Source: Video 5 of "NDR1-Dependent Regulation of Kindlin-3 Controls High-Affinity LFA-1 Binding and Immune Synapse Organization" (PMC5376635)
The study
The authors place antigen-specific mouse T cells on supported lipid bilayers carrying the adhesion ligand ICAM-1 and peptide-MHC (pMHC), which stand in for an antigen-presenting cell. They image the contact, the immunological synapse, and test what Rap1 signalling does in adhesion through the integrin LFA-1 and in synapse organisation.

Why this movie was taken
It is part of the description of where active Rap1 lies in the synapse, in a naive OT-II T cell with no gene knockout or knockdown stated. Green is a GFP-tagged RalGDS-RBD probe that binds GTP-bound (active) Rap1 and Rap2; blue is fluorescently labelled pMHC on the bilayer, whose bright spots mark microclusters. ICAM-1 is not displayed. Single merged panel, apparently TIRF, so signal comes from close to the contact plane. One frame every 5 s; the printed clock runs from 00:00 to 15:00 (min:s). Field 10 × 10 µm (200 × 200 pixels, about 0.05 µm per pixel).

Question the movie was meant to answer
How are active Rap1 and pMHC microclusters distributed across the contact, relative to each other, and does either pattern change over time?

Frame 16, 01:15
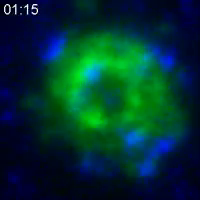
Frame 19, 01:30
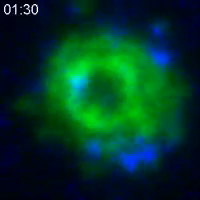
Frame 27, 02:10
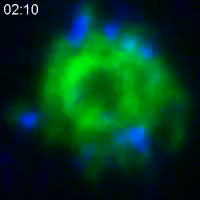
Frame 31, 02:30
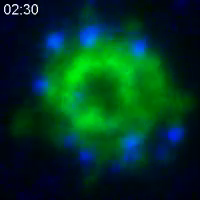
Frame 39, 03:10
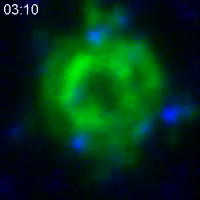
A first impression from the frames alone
Bright pMHC clusters lie beyond any detectable active-Rap membrane. In the frames, some of the brightest compact pMHC spots lie outside the visible probe footprint, apparently with no probe-positive process joining them to the cell. Earlier counting put about a quarter of bright clusters beyond the footprint. Inference: thin Rap-inactive microvilli or filopodia may gather antigen before Rap activation, or the cell may leave receptor-bearing vesicles or antigen behind. Mobile pMHC aggregates on the bilayer are the main alternative. If the spots are cell-bound, antigen capture and Rap activation are separated in space.

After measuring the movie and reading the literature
Outlying antigen spots sit on faint cell edges
In the one cell filmed, bright antigen spots that look detached from the T cell mostly lie over its thin, dimly fluorescent edges and feet, visible once the image is brightened, so the movie does not show antigen gathered where the cell's Rap signal is absent.

What could not be tested comes first: there is no membrane dye, TCR label, cell-free pMHC bilayer or second cell, so all counts below describe one cell.

A T cell on an antigen-bearing bilayer gathers pMHC into microclusters. The first reader saw some beside the green, active-Rap-labelled cell and proposed that Rap-inactive processes capture antigen, or that it is left behind.

The spots are real, and 214 of 808 bright clusters lie outside the contour at 30% of body green. That share depends on where the edge is drawn: 6.9% are below 10% of body green, and 35 of 808 below about background plus 3 SD. Among clusters with SNR above 20, 0 of 460 are green-negative. Brightened green shows a dim skirt and feet.

Another file shows the same cell at the same times without blue (green r = 0.997). It matters because the merged video loses green under blue. In it, all 4 named spots have green 11-63 SDs above background, joined to the body. At 08:30-08:40 the spot lies at a discrete green foot that lasts over a minute while the blue comes and goes. At 01:15 green is also locally high. At 00:25 and 13:15 it is not (72nd and 29th percentiles), so haze could account for it; 13:15 lies within the 30% edge.

Across 92 clusters 0.25-1 µm outside, green exceeds 83% of equally distant positions (CI 76-88%), falling to 57-61% at the same places 30-60 frames away. Against this, only 18% have a separate local green peak (matched 6%), the effect is weak beyond 1 µm, and 44 of 214 outlying clusters are not joined to the body at a 5% contour. Off-body green is equal with blue present or absent: no bleed-through and no sign of antigen before probe, but also no rise of probe with antigen.

The green-negative residue is dim and brief (31 spots beyond 0.5 µm, median SNR 8.9). Bilayer fluctuation or aggregates would explain it; that is inference.

The paper reports peripheral pMHC microclusters, plots them outside the Rap1 ring in Fig. 3B, and says dSMAC Rap1-GTP is missed by TIRF. Edge formation of microclusters is established (PMC4923147), as are microvillar TCR clusters and shedding in this system (PMC6128830).

Green shows that probe signal lies under the spots, not that Rap is active there: the probe is cytosolic at rest and the vector carries Venus. The apparent separation of antigen from Rap is mainly a display-contrast artefact.

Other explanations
1. Rap-inactive microvilli gathering antigen before Rap activation. For: membrane too thin for TIRF, or haze mistaken for membrane, cannot be excluded. Against: strong clusters are green-positive (0 of 460 negative); at the same off-body pixels green is equal with blue present or absent (mean 0.107 vs 0.106 of body, 204 frame pairs), so no sign of blue before green. That equality equally means green does not rise with the cluster. About 5%.
2. Shed vesicles or antigen left behind. For: known for T cells (PMC6128830). Against: this cell stays in place; of 31 green-negative spots over 0.5 µm out, 23% have a neighbour within 0.4 µm at the next frame and none at 30 frames. About 3%.
3. Mobile pMHC aggregates or bilayer fluctuations, enlarged by per-frame blue scaling. Best reading (about 75%) of the green-negative residue, which is weak (median SNR 8.9 vs 25.7 at the edge), brief and often near field corners; another cell's edge is possible. About 7% for the named spots.
4. Chance or haze overlap with the dim cell margin. Against as a general account: rank 83%, and its loss with time shift. Open for 00:25 and 13:15.

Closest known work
PMC5376635 (opened): nearest; same cell, peripheral pMHC clusters outside the inner Rap1 zone. It does not count off-footprint spots. Nothing is left as a new biological finding; the count by green level is only a re-measurement of this movie.
PMC4923147 (opened, passages): TCR microclusters are continuously generated at the lamellipodial edge and move inward. Same as the best explanation; no Rap probe.
PMC6128830 (opened, passages): OT-II T cells on pMHC/ICAM-1 bilayers; microvillar TCR puncta move to the cSMAC and TCR-rich particles are shed, more in kinapse mode. Same system, no Rap probe; covers the microvillus and shedding ideas.
PMC6748831 (opened, passages): synaptic ectosome trails left by migrating T cells; this cell does not leave.
PMC12936205 (opened, passages): outward-moving microclusters in primary T cells; no Rap, not beyond the cell.
PMC5821895, PMC8222282, PMC10036606 (search abstracts only): microvillar contacts. No search result reported probe-free, cluster-positive membrane.

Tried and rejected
Tracking off-cell clusters: only about 35% of green-positive spots beyond 0.5 µm have a neighbour within 0.4 µm at the next frame, so identity is unsafe. Mutual-neighbour links hint at slight inward movement 0.3-1 µm outside (-0.085 ± 0.040 µm per step, 44 links; 4 links beyond 1 µm): too few, and open to regression to the mean. Absolute brightness across frames was not used, as the blue background and scaling appear to change per frame (inferred). Merged-movie green was replaced by the blue-free movie. The first foot script failed and was rerun. A local-green-peak test supports discrete feet in only 18% of 92 outlying clusters, so I do not claim that most sit on distinct protrusions.

